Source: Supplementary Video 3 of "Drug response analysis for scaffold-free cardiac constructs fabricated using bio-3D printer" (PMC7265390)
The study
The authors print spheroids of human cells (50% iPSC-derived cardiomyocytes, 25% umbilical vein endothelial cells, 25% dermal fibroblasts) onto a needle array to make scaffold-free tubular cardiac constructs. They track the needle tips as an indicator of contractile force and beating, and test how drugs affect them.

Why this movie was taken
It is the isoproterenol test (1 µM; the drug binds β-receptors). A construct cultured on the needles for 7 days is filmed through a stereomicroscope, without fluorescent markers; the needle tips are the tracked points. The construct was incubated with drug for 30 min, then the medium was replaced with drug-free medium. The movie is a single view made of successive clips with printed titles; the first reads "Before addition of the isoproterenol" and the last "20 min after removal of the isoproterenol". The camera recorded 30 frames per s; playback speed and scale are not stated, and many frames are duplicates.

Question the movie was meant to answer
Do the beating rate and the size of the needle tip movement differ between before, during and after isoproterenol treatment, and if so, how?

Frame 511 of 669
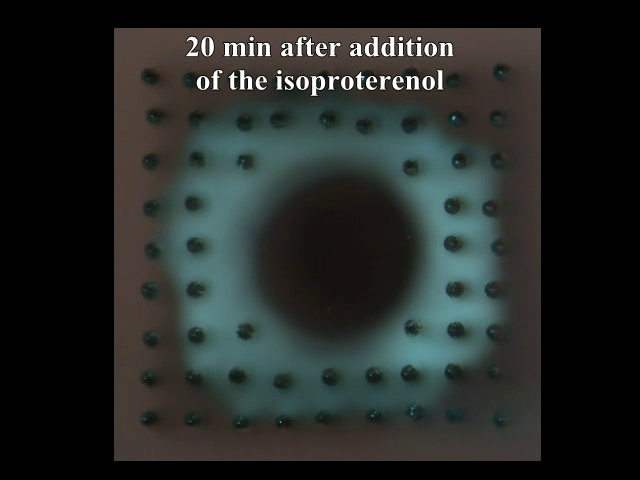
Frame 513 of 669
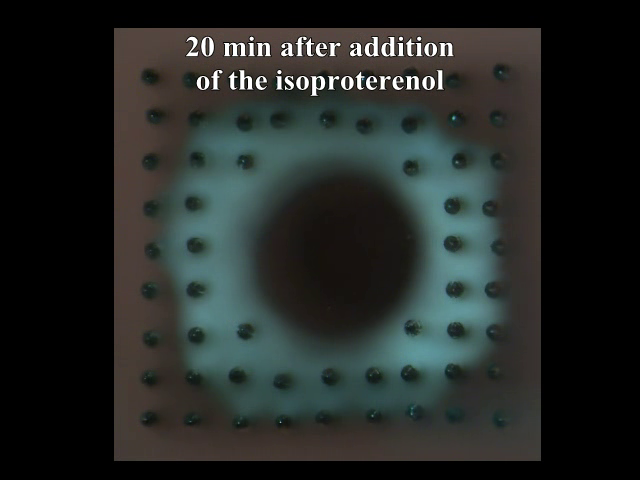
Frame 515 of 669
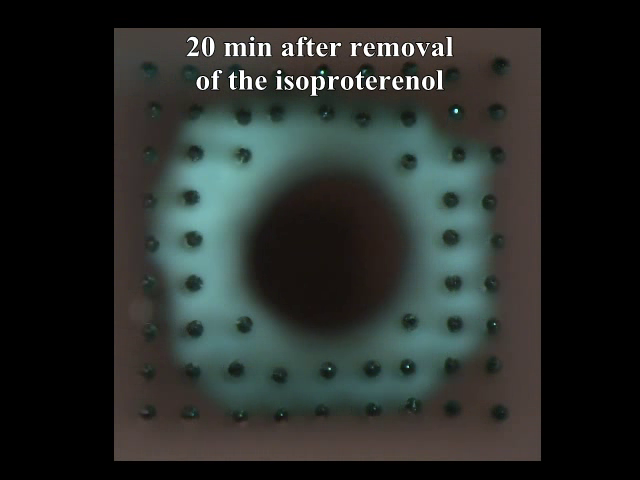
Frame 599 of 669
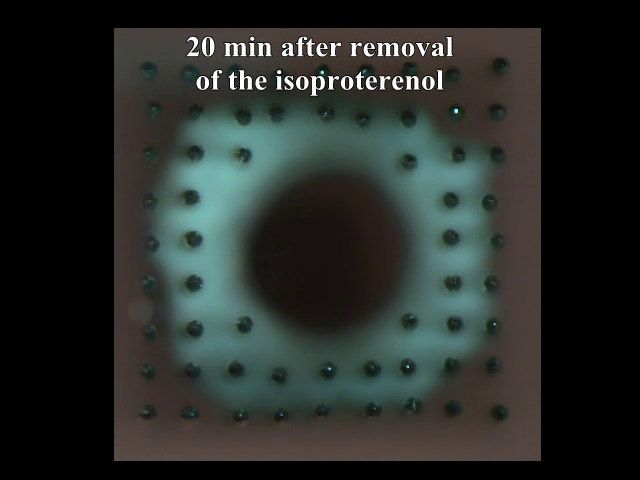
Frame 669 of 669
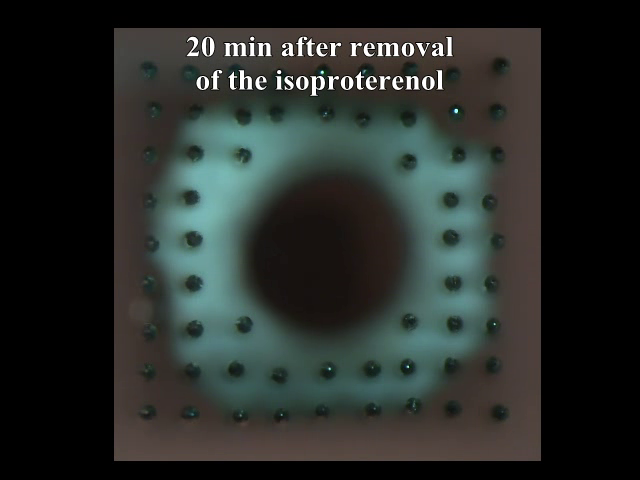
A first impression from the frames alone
Fast rhythm does not recover 20 min after isoproterenol removal. Seen: five twitches start about 28 frames apart, matching the 20-min drug clip and more than twice the baseline rate (about 66 frames apart), with no slowing within the clip. Established: agonist dissociation, phosphodiesterases and phosphatases normally let pacing fall after washout. Inference: drug held in the thick scaffold-free wall, lasting cAMP/PKA signalling (for example from internalized receptors), or warmer or fresh medium could sustain the rate. If the cause is biological, dense constructs keep a memory of brief drug exposure that would bias sequential drug tests.

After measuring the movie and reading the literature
Heart tissue stays fast after stimulant removed
In one filmed printed ring of human heart cells, the beat rose from about 28 to about 65 per minute with isoproterenol and was still about 64 per minute 20 minutes after the drug was replaced with fresh medium, but the movies cannot say whether leftover drug action or changed conditions kept it fast.

The tests that would identify the cause are missing: no matched vehicle exchange, temperature log, residual-drug or cAMP measurement, or later time point. So the observation is confirmed and its cause is open.

What is seen, in one construct: the ring beat every 65 frames before drug, every 27 just after addition, every 28 at 20 min in drug, and every 28 at 20 min after removal. All 4 of 4 washout intervals are at the drug rate. A sister clip paced at a titled 1 Hz gives 30.1 frames per beat, so these are real-time rates of about 28, 67, 64 and 64 per minute. The twitch also stays short: 5.5 frames at half height after removal, 6.3 in drug, 9.8 before.

The slightly preferred cause (45%) is incomplete reversal of a saturating dose. Methods describe one replacement of 1 uM medium with no stated rinse, and a published hiPSC-cardiomyocyte rate EC50 is 18 nM. A few per cent carry-over could therefore be enough. That is inference; so is lasting receptor or cAMP signalling. Thick-wall trapping looks less likely, because cardiomyocytes are reported at the outer surface and the effect is complete in the first drug clip.

Changed conditions are nearly as likely (40%). Among unpaced drug-free clips, 2 of 5 constructs beat at the washout rate and 3 of 5 beat slowly. The washout twitch is narrower than in drug and its movement smaller (0.82 of baseline). Fading drug does not predict further narrowing, but warming does: from 37 to 43 C twitches narrowed from 9.0 to 6.3 frames and shrank by about 16%. Against warming alone, the same step shortened the interval only from 44 to 38 frames, and the slow baseline has a 37 C-like width (9.8 against 9.0, with 16.9 at 27 C). Exchange after propranolol or blebbistatin raised rate above its start in 0 of 2 movies, but both started fast. The 2.3-fold rise is also larger than two published isoproterenol responses. These comparisons are between constructs.

The source paper already plots the fast rhythm after removal in Fig. 6b. Its text and Fig. 6c cover only movement, which returns, and call the response reversible. My movement ratios (0.87, 1.00, 0.82) did not reproduce the reported increase, but motions are near one pixel and half the frames were decoded.

I found no paper on 20-min isoproterenol washout in such constructs; human engineered heart tissue is reused after overnight wash-out. What is left is a caution about one trace: recovered movement did not mean recovered rate. A vehicle exchange at logged temperature, then propranolol after removal, would decide the cause.

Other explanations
1) Changed conditions: baseline clip cooler or quieter, or washout clip warmer, so the fast rate is not (only) drug; about 40%. For: 2 of 5 drug-free constructs beat at 27.8-28.7 frames; washout twitches are narrower and smaller, as at 43 C; strong temperature dependence with no temperature stated for drug recordings. Against: baseline width is near the 37 C value; across 27 to 43 C in Video 2 rate rose 2.2-fold with 2.7-fold narrowing, against 2.3-fold and 1.8-fold here (different constructs, so weak); 1 h after doxorubicin addition the interval moved only from 66 to 62 frames, not a matched control. 2) Fresh medium or exchange alone: about 10%. Against: 2 of 2 other exchanges did not raise rate above start (30.0 then 27.7, before 27.8; 31.0 then 28.0, before 28.7), but they may have been at a ceiling; and the rate was already the same before the exchange. 3) Playback, splice or mislabelled clip: about 5%. Against: timebase from 1 Hz pacing, visibly different light and framing in the last clip, and Fig. 6b plots the same rhythm.

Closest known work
Nearest: PMC7265390 (opened, full text): same experiment; plots the persistent rate but comments only on recovered movement. Left as new: only the explicit statement and timing that rate did not return with movement in this one trace, and the persistent short twitch. PMC3197640 (opened by find): human engineered heart tissue speeds up with 100 nM isoprenaline, reversed by carbachol, and is reused after overnight wash-out; no 20 min washout in passages read. PMC11190318 (opened by find): hiPSC-CM isoprenaline rate EC50 18 nM, maximum about +100%; it also reports beating stopped at 1 uM in a first experiment, unlike here. PMC7645446 (opened by find): rate rises at 1-10 nM isoproterenol; no washout found. PMC12004430 (opened by find): 10 uM ISO raises rate 31-46%; no recovery after removal found. PMC6296519 (opened by find): same group's earlier construct; no isoproterenol hit. PMC9288959 (not opened, search opening only): OCT3/MAO-A and intracellular beta1 signalling, a lead for memory only.

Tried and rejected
Playback or clip-speed artefact: rejected by 30.1 frames per beat under 1 Hz pacing. A uniquely cold baseline: weakened, not rejected (37 C-like width; 3 of 5 drug-free constructs are slow). Thick-wall trapping: weakened by the immediate effect and outer-surface cardiomyocytes. Twitch shape as proof of drug action: rejected, since washout twitches also resemble the 43 C clip. Propranolol recovery as proof that washout removes any ligand: not used, because arrest at 5 uM may be a low-affinity effect (inference). Needle amplitude as a test of force: too near 1 px.

